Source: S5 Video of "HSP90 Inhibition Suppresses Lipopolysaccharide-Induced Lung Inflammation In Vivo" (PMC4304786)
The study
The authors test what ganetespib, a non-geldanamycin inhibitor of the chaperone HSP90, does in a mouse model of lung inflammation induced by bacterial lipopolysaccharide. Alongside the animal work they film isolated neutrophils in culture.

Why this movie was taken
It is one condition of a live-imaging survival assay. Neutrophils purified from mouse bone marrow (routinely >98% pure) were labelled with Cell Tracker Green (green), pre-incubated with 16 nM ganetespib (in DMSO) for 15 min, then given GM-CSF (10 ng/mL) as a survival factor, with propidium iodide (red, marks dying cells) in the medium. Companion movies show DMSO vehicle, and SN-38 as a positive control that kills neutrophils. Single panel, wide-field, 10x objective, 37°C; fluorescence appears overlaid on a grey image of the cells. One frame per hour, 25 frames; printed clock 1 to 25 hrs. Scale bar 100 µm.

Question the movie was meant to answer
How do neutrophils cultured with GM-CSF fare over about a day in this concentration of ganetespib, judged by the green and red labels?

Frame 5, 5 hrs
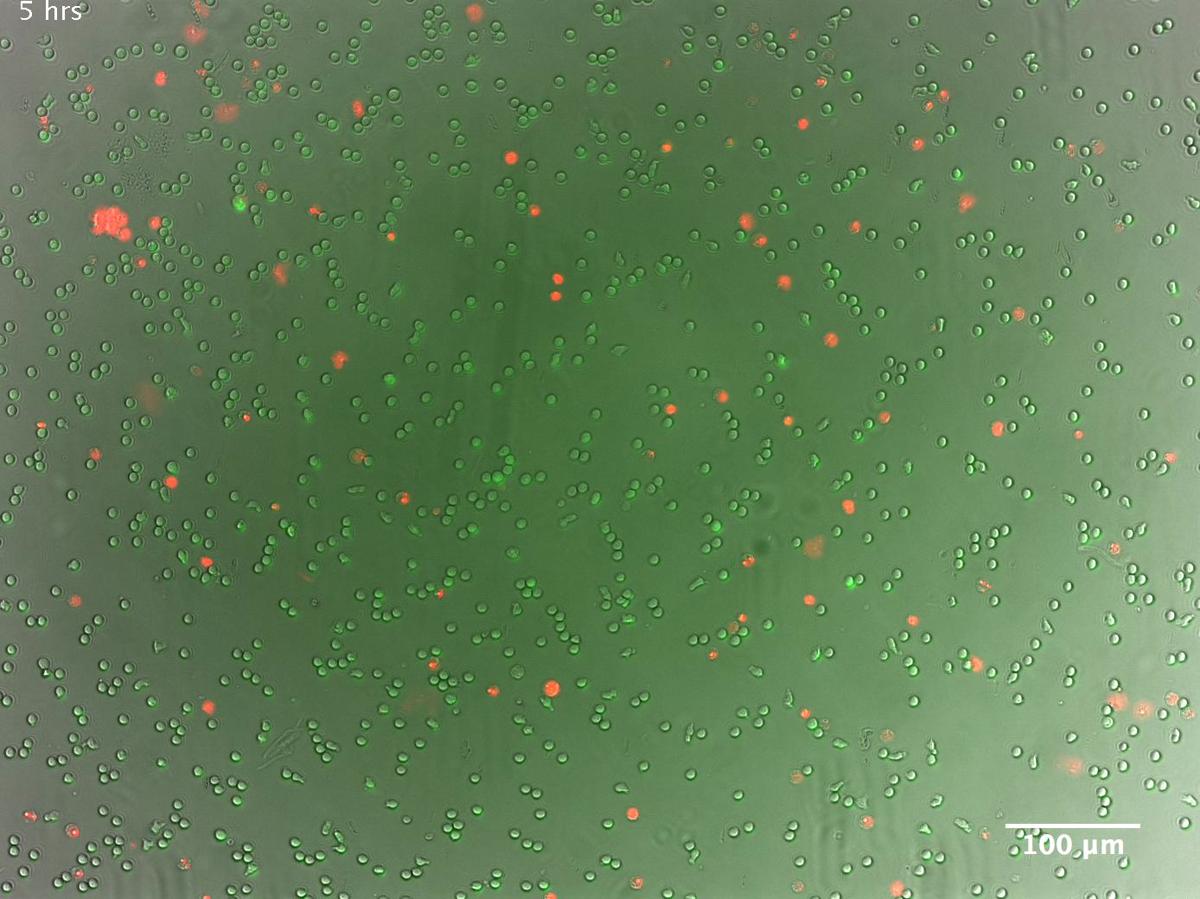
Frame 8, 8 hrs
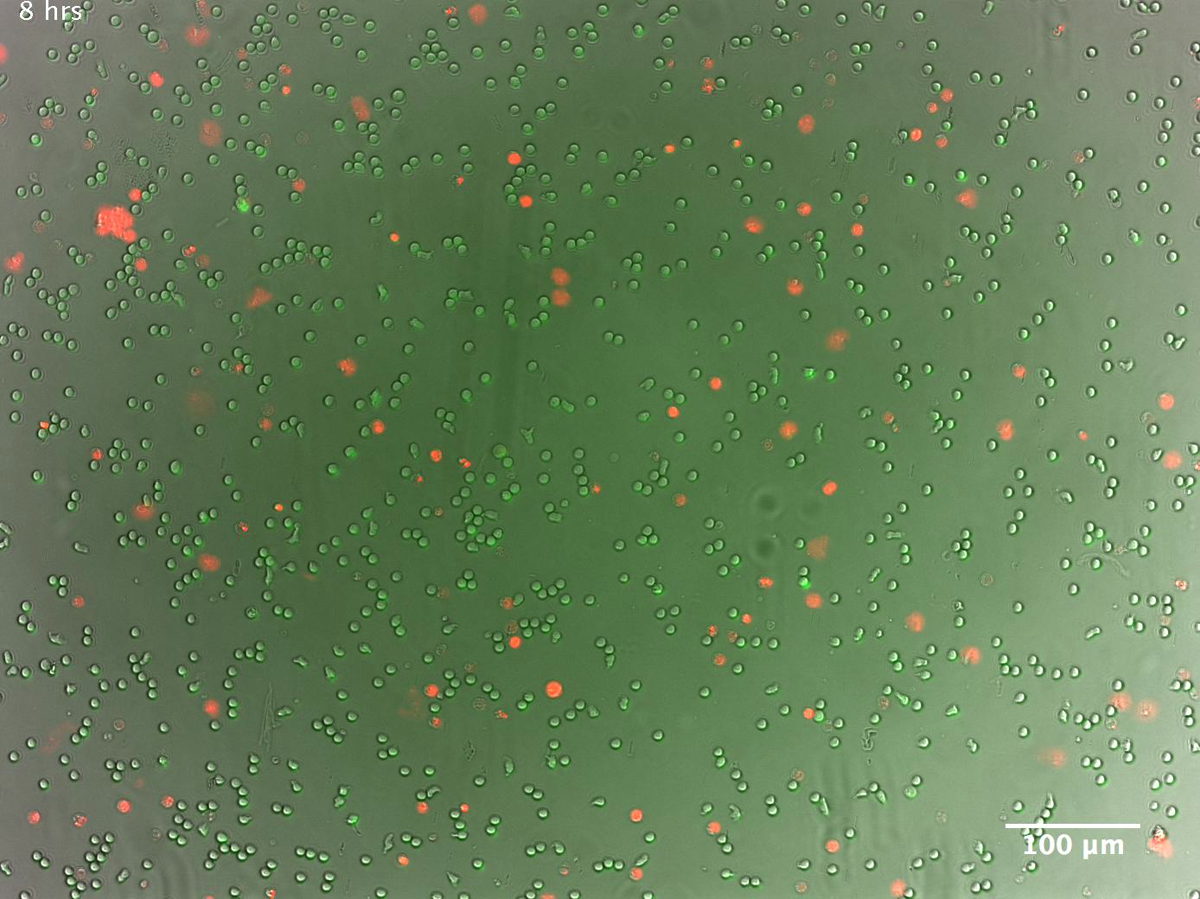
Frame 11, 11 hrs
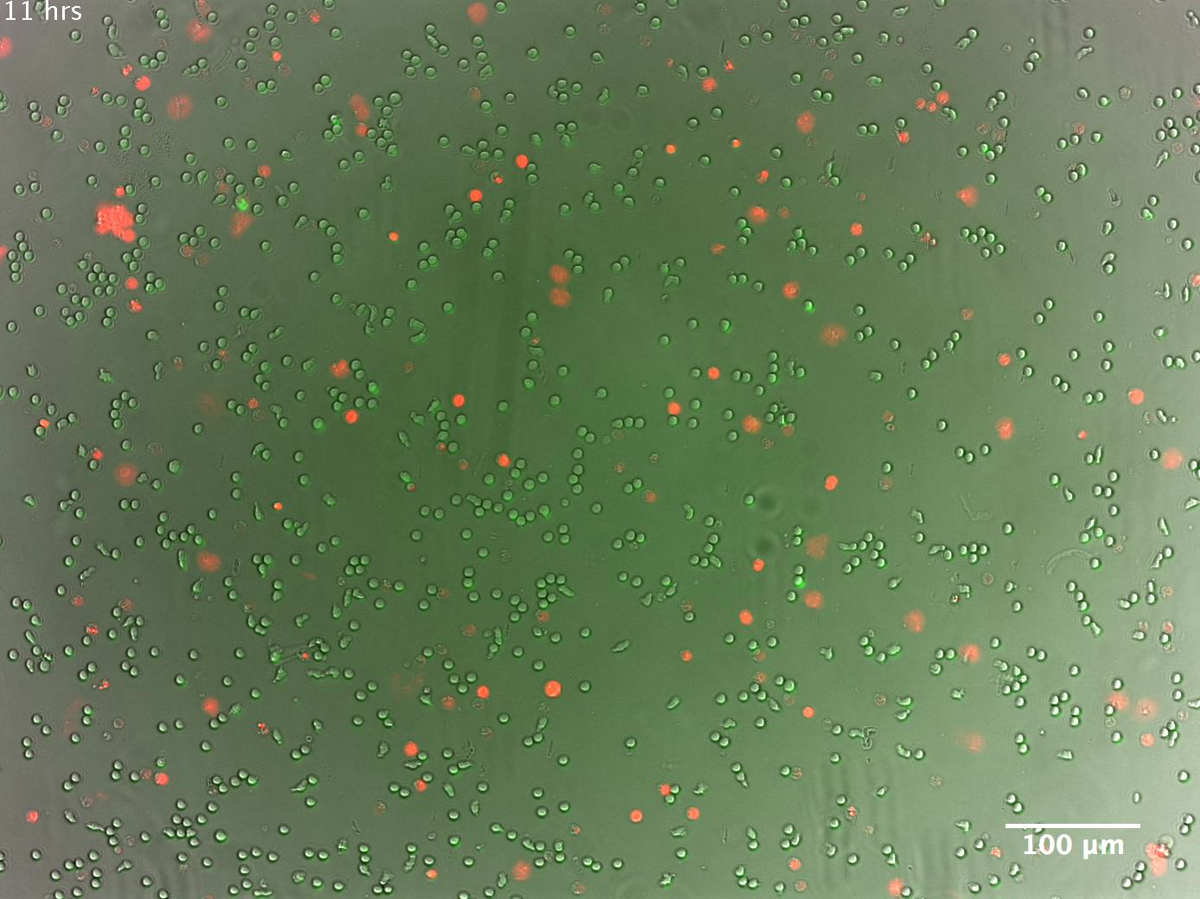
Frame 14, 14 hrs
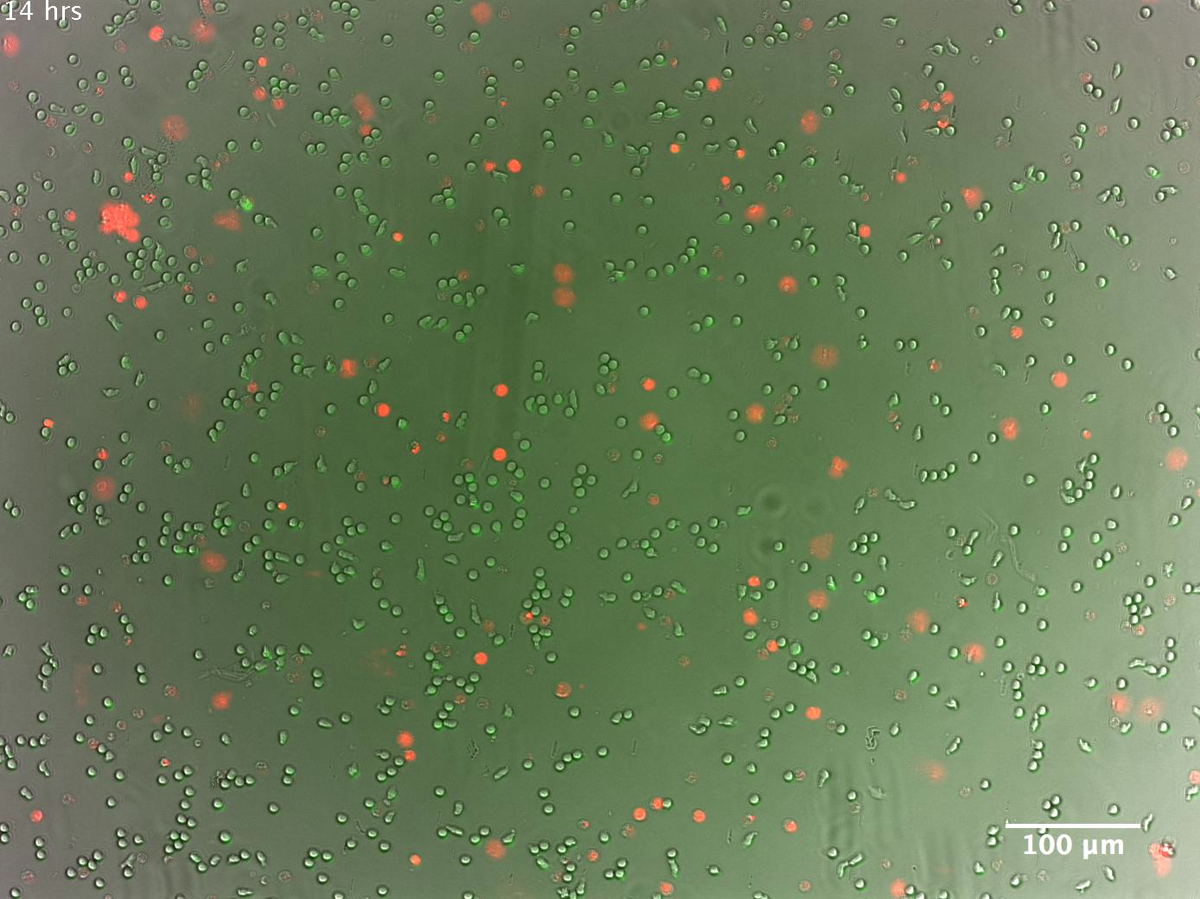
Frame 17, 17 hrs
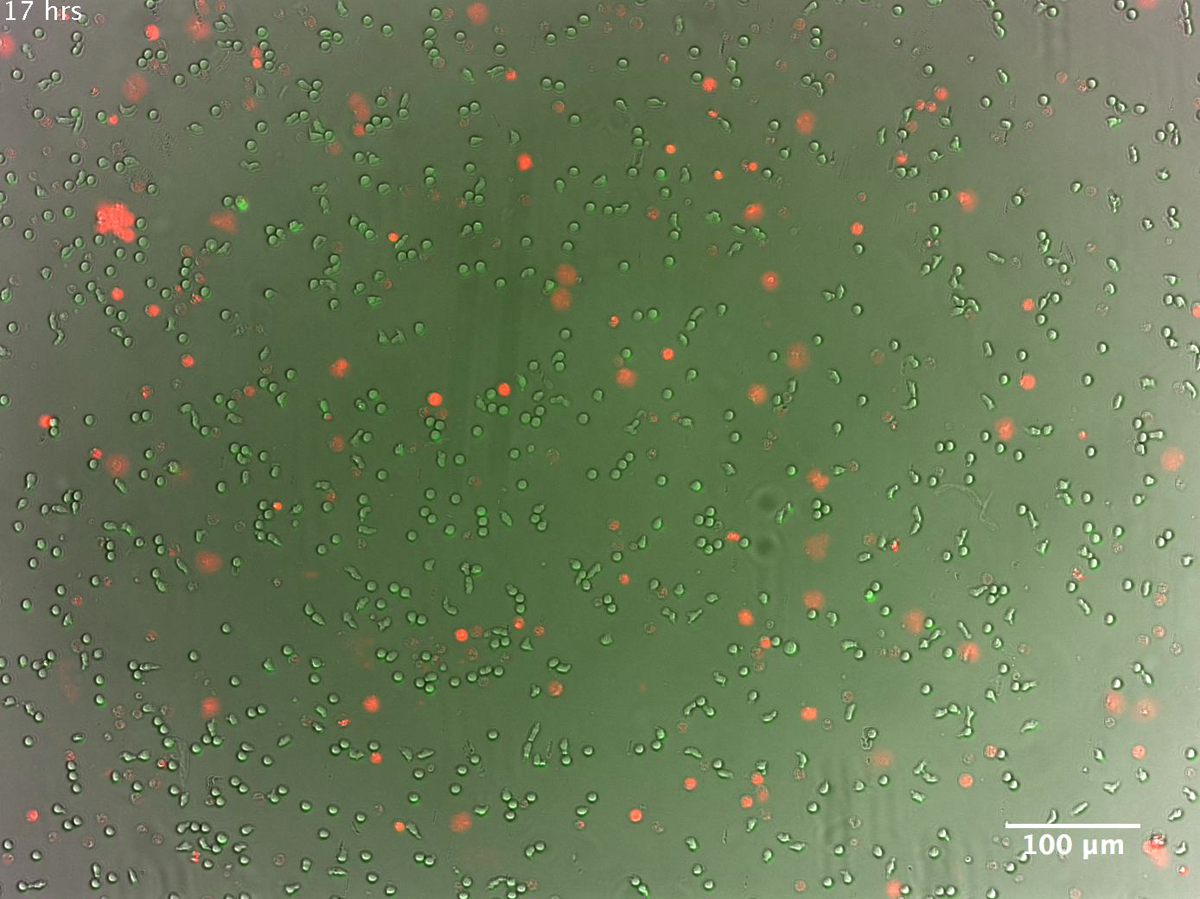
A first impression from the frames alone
Long-condensed corpses enlarge abruptly after more than half a day, while a similar one never does. Seen: the far-left body is small, stained and fixed in place from about 4 h to 16 h, then appears as a clearly larger, brighter round body at 17 h, with intact cells touching it, and stays large to 25 h. The body right of the clump stays small from about 4 h to 20 h, is larger at 21 h and remains so. A third small body stays small and in place throughout. The notes describe early spreading (5-8 h) and fading, but not this late, stepwise, unsynchronised enlargement. Inference: a compact propidium iodide-positive corpse may be metastable, with tightly packed chromatin that later unpacks suddenly, perhaps through proteases or nucleases released by survivors or by its own granules. The survivor contact at 17 h suggests a trigger, but it is a single case. A newly dying cell settling on the same spot is the main alternative.

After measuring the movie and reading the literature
A few stained corpses suddenly swell hours later
In three of five films of cultured mouse neutrophils, a minority of small, dense, dye-stained corpses (9 of 69 counted in four films) stayed compact for about 6 to 17 hours and then, within one or two hourly frames, grew to about twice their area and lost their optical relief, with or without the drug.

The assay treats propidium iodide staining as the end of a neutrophil's story: Figure 4B plots the percentage of stained cells. This finding says a few corpses change again long afterwards. They do, but it is a minority event, and its mechanism is untested.

Both named bodies behave as described. The far-left one creeps from 42 to 86 px, then reaches about 160 px at 17 h and 190 px later. The one right of the clump is flat at 80-88 px for ten hours, then 150 px at 21 h and about 170 px later. The comparison corpse stays at 56-70 px. The rise is present at four thresholds, and other corpses do not change in the same frames.

I then counted. By one rule applied to four movies, 9 of 69 bright compact corpses made a lasting step that held up by eye: 5 of 18 here, 2 of 11 in DMSO with G-CSF, 2 of 32 in ganetespib with G-CSF, and 0 of 8 in the matched DMSO with GM-CSF control. One of the five here is early. Drug is therefore not required, but a drug effect on frequency cannot be judged from one field each. SN-38 was too crowded to test.

Bright field supports a physical change: small refractile bodies become broad, flat discs. Relief fell by at least 39% in all nine steppers and in 3 of 60 others. Against a simple simultaneous event, the far-left body kept its measured relief in the step frame, where an intact cell overlaps it, and lost it over the following hours.

Survivor contact as trigger is not supported: the far-left corpse had a neighbour within a pixel for 13 h before stepping, and other corpses were touched repeatedly without a step. A second arriving cell is unlikely because the compact body vanishes, but hourly frames cannot exclude it, and stained neighbours inflate the area in two of the nine.

The best reading is staged death: dye entry first, final lysis with nuclear spreading about 6-17 h later. That chromatin spreads is inference. Proteases and nucleases were not tested, red saturation prevents a dye budget, and some bodies may not be neutrophils.

The source passages read and Figure 4 do not report it. The nearest known result is rapid chromatin swelling in stimulated neutrophils (PMC6138659); staged permeabilisation and separable rupture are also known. What is left as new is the long, variable delay in a minority of corpses.

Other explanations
1. A second dying cell arrives on the spot: about 12%. The compact body disappears instead of remaining beside a newcomer in A, B, D and E, but hourly frames cannot exclude it, and stained neighbours really do inflate S2 (901,514), S1 (695,35) and the rejected hit (934,107).
2. More dye uptake with blooming, no true spread: about 8% as sole cause. Growth at all thresholds and the broader bright-field disc speak against it; saturation stops a full test.
3. Focus or display change: about 3%. Neighbours are unchanged in the same frames.
4. Survivor contact as trigger: about 5%. A had an intact cell within 1 px from frame 4, 13 h before its step; B had gaps of 3 and 6 px just before and at its step; C and especially (103,454) were touched repeatedly without a step. Contact was measured for 13 bodies at hourly frames, so brief contact is not excluded. S4 (641,804) did have contact at its step, as did A.
5. NET-type programmed decondensation: resembles it in area, but staining precedes spreading by hours and no inducer was added. Untested without markers; not given a separate number.
6. The compact bodies are contaminating non-neutrophils: a question of identity, untestable here, and it would limit what the finding says about neutrophils.

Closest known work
Nearest: PMC6138659 (opened). In stimulated human neutrophils chromatin area stays constant, then expands within minutes and finally ruptures the membrane. Same: plateau then rapid expansion. Differs: the expansion there precedes membrane rupture, about 1 h after stimulus; here corpses are dye-positive for about 6-17 h first, unstimulated except for survival factor.
PMC8720079 (opened): staged permeabilisation in secondary necrosis of L929 cells, dextran entry before nuclear dye, dextran loss mainly in stained cells. Differs: population flow cytometry; no late nuclear spreading in the passages read.
PMC9754625 (opened): NINJ1-driven membrane rupture separable from loss of viability in macrophages. Differs: ballooned cells, no compact stained corpse in the passages read.
Seen in search results only, not opened: PMC5423591, PMC13012954.
Left as new: only the long, variable delay between staining and spreading in a minority of corpses.

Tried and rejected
Survivor contact as trigger: not supported. Drug dependence: the event is not exclusive to ganetespib (2/11 in drug-free S1), but 5/18 here against 0/8 in the matched S4 control is too few bodies, from one field each, to say whether the drug or growth factor changes its frequency. Focus: rejected. Integrated dye signal: unusable through saturation. Registration of S3 and S4 first failed and was redone with bounded shifts; S4 frames 1-2 remain doubtful. SN-38 as a comparison: abandoned for crowding. Corrections to my first report: the compact stage lasts about 6-17 h, not 4-17 h; relief in A does not fall in the step hour; S4 is negative under the uniform rule.

